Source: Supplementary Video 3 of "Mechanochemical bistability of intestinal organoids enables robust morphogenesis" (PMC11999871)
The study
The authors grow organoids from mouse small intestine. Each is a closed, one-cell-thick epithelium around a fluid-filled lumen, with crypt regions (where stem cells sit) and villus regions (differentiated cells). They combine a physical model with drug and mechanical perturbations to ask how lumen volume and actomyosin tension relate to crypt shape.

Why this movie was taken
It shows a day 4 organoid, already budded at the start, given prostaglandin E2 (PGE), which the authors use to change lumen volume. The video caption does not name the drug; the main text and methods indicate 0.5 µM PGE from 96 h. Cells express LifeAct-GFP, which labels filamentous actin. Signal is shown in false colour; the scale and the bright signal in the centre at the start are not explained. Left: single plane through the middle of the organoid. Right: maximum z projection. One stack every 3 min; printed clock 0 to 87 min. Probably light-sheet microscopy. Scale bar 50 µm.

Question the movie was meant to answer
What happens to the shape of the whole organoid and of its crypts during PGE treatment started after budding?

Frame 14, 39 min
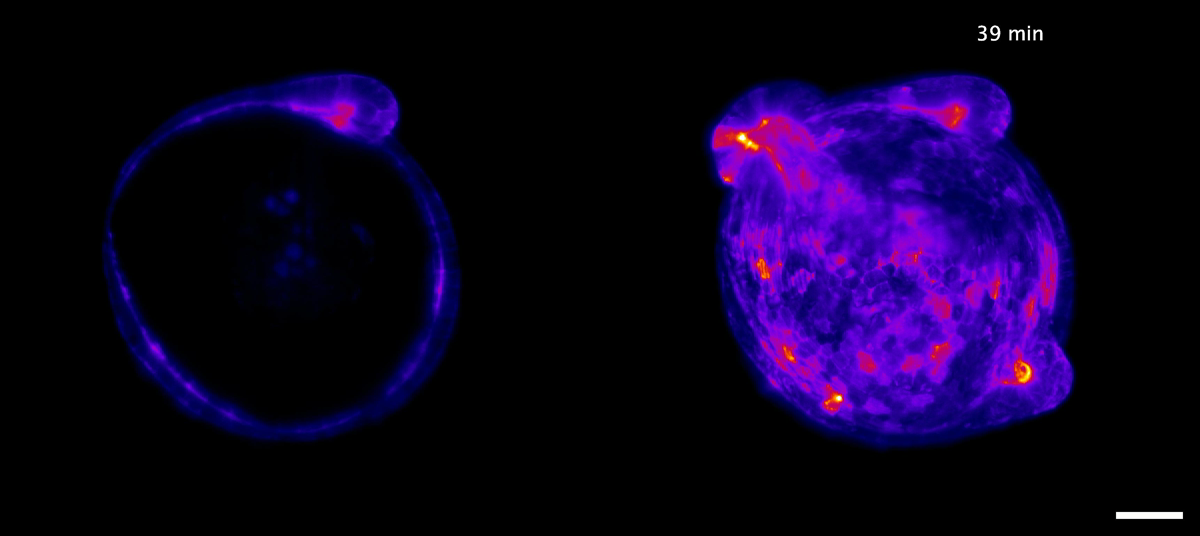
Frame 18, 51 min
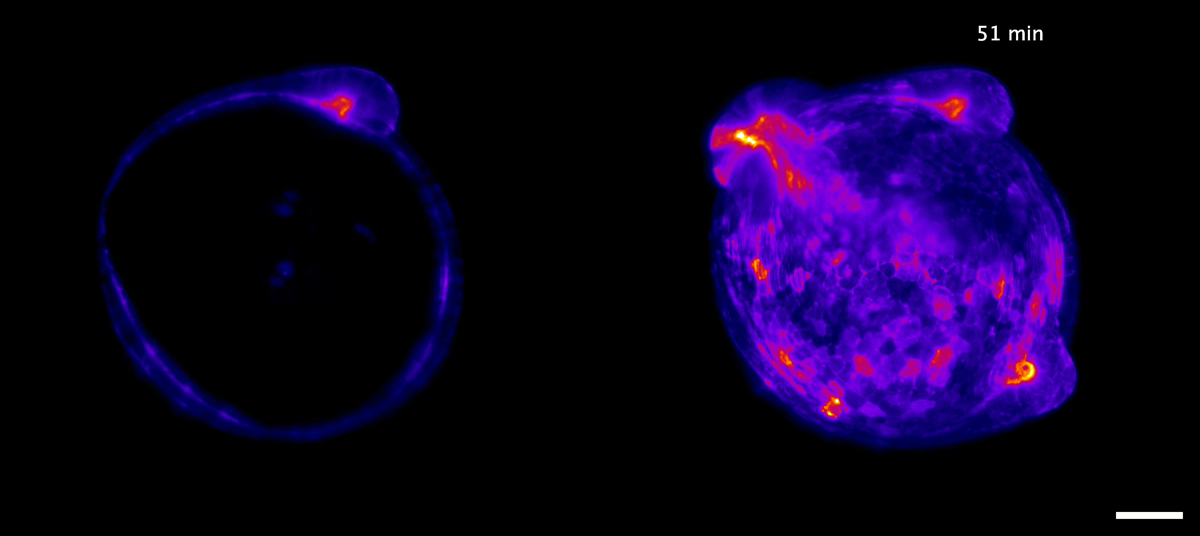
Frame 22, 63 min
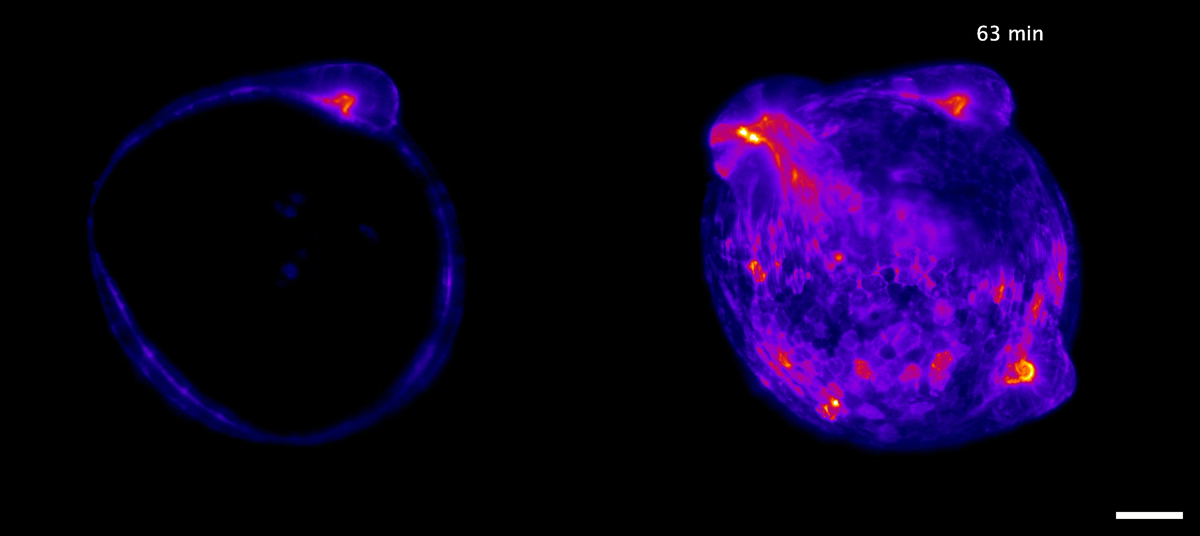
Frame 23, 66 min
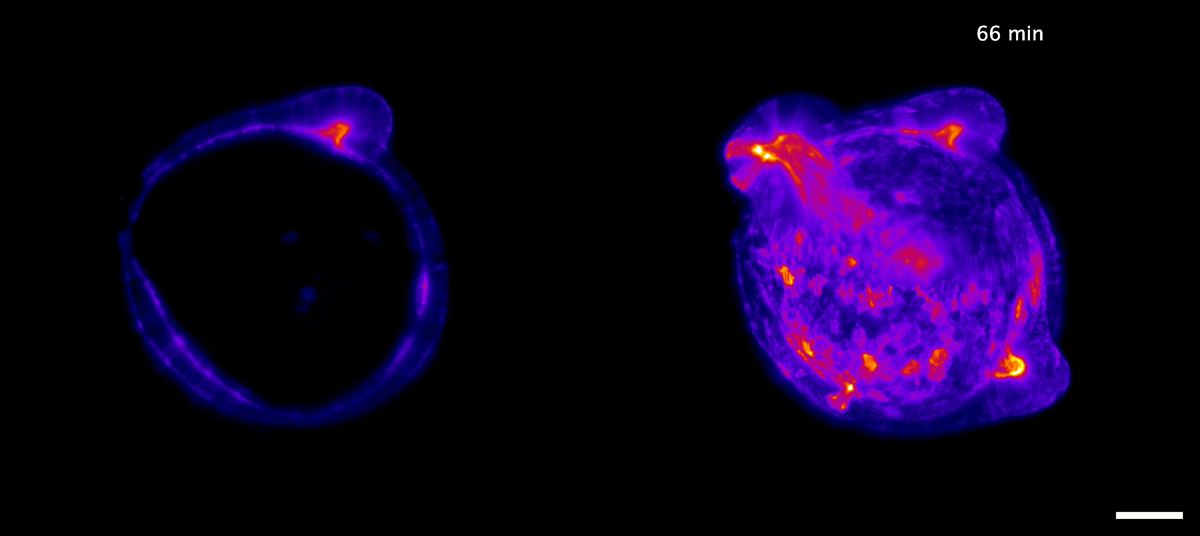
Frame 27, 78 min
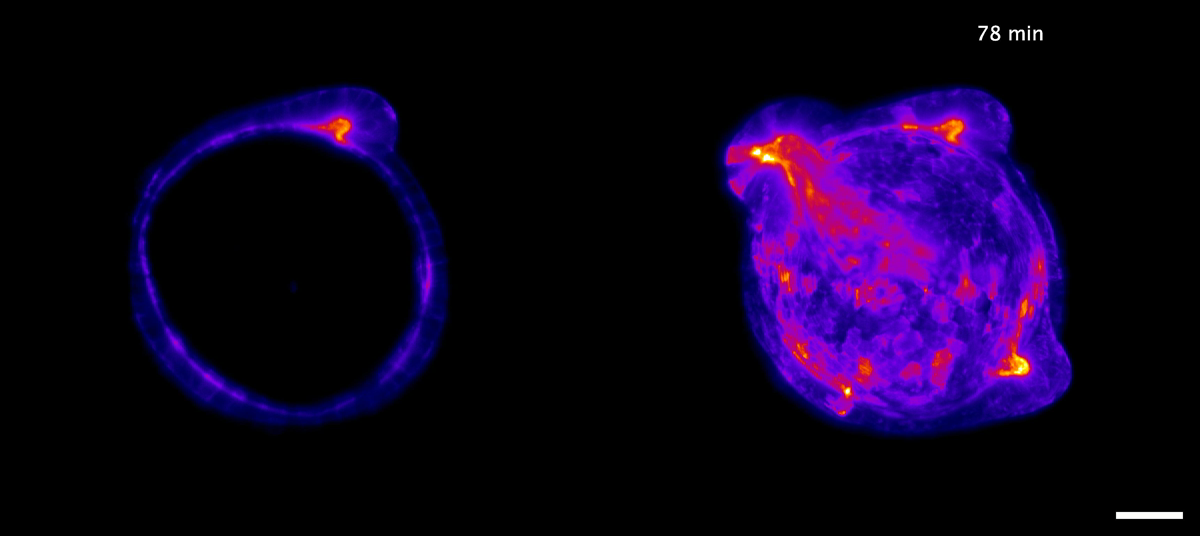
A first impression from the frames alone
Very thin and much thicker wall domains coexist around one lumen. Seen: near peak size one flank is about 8 µm or less while other wall stays about 12-16 µm. During the 39-57 min period most of the wall regains height but this flank stays very thin and faint. Established: pressurised epithelial domes can show superelasticity, where highly stretched, cortex-depleted cells coexist with barely stretched ones at similar tension. Inference: this flank could be such a superstretched domain, or a damaged or intrinsically soft patch. Either would explain why strain localises there and why release recurs there.

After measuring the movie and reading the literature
One weak patch of organoid wall stays thin
In one gut organoid blown up with fluid, a small patch of wall thinned far more than the rest and stayed thin while the organoid shrank slightly; the same place was disrupted in one of two fluid releases, but whether it was damaged, soft or reversibly over-stretched was not tested.

An organoid swollen by PGE is a pressurised bag, and its wall does not thin evenly. This is seen in 1 organoid, in one section. The cause is untested: tension, pressure, leakage and single-cell shape cannot be measured here.

What is seen. At 63 min the left flank is about 6 µm thick, while the lower-left and right walls are about 20-24 µm. Two threshold rules agree, and section and silhouette nearly coincide at flank and lower-left wall, so a slanted cut is unlikely.

Part of this is ordinary. The source paper plots crypts staying tall while villus flattens. The thick walls lie beside crypts, and thickness order is largely set by 30 min (rank correlation 0.85-0.97).

The unusual part is timing. Until 30 min the flank thins along with other walls. Between about 30 and 45 min the section area falls about 9%; the median wall holds (ratio 1.04), but 10-20 degrees of flank lose almost half their thickness. At equal organoid size the flank is then 0.52 of its first-inflation value, against 1.11 for the lower-left wall and 1.01 for the right. At 66 min the organoid collapses by about a fifth in one interval and the flank is the disrupted place. That is 1 of 2 releases; in the first no hole is resolved, although the faintest wall point lies at 194° when it begins.

Measurements against a fixed weak patch: the bottom wall thins as steeply during the second inflation (slope -3.53 against -3.58); contrast after collapse returns to its earlier level (0.57 against 0.55); at matched size the flank recovers from 0.52 to 0.73; the faintest point wanders over 183-198°.

Superelasticity in its simple form predicts that the stretched domain shrinks as the bag deflates. Here it deepened, so local softening or damage fits somewhat better, but full recoil at collapse suits superelasticity, and hysteresis or a small plane shift at 30-36 min remains open.

Video 4 shows a hole opening in thin wall and closing by 98 min, but over half of its wall was already about 5 µm or less, so it confirms mixed thickness and rupture, not a localised patch. The paper prints these frames in Extended Data Fig. 1F; its legend does not mention the hole.

Recurrent rupture at pre-stretched sites is established in Hydra, and swell-collapse cycles in other organoids. What is left is a single-organoid case of history-dependent local thinning in intestinal epithelium. Imaging the patch en face with a membrane marker and lumen dye across two releases would test it.

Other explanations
1. Superelastic domain (about 20%): for, large strain, faint cortex, recoil at collapse, full relative recovery; against, it deepens while the organoid shrinks and has different thickness at equal area. Hysteresis or delayed reinforcement elsewhere could rescue it. Tension was not measured, so not excluded.
2. Ordinary crypt/villus contrast or a pre-existing thin region (about 20% as the whole cause; certainly part): thickness rank at frame 11 matches frames 8, 18, 22, 24 and 30 (0.97, 0.93, 0.93, 0.85, 0.93); the paper plots the crypt/villus aspect ratio rising with inflation. It does not explain the flank-only step after frame 11.
3. Small z shift or rotation at 30-36 min bringing another strip of flank into the section (about 10%): the bud and luminal debris persist and both walls are near edge-on, but the step coincides with shrinkage and no raw stack is available.
4. Threshold or display effect: two threshold rules agree; rejected.

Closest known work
Nearest: PMC11925399 (Hydra spheroids; passages opened). Same: swelling, focused stretching before rupture, holes recurring at fixed sites and resealing (33 holes in 19 movies). Differs: sites are actin-fibre foci in a two-layer contractile tissue. PMC7903752 (epithelial organoids; passages opened): inflation, sudden collapse and re-inflation, rupture assumed above a critical pressure; no fixed thin site in passages read. PMC10329037 (MDCK domes; passages opened): active superelasticity and scattered stress-strain data; no thin persistent patch in passages read. PMC11999871: source paper. Latorre et al. 2018 is cited in these papers but was not opened. Left as new: a villus patch in one intestinal organoid that thins alone during partial deflation and keeps about half its earlier thickness at equal organoid size.

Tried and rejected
First segmentation failed where the flank fell under threshold (frames 12, 20, 21); redone in a check, where frame 12 area failed again and was replaced by the a check value. Scripts in checks stopped with errors and were rerun. Frames 1-4 were not used for thickness because lumen glare hides the inner edge. Integrated LifeAct was not read as actin loss because lumen glare falls with time. Cells in the patch cannot be seen en face because it lies on the projection's edge. Dropped: Video 4 as support for a localised weak patch, since most of its wall was thin. Literature searches found no report in intestinal organoids, but they match words in an open subset only.

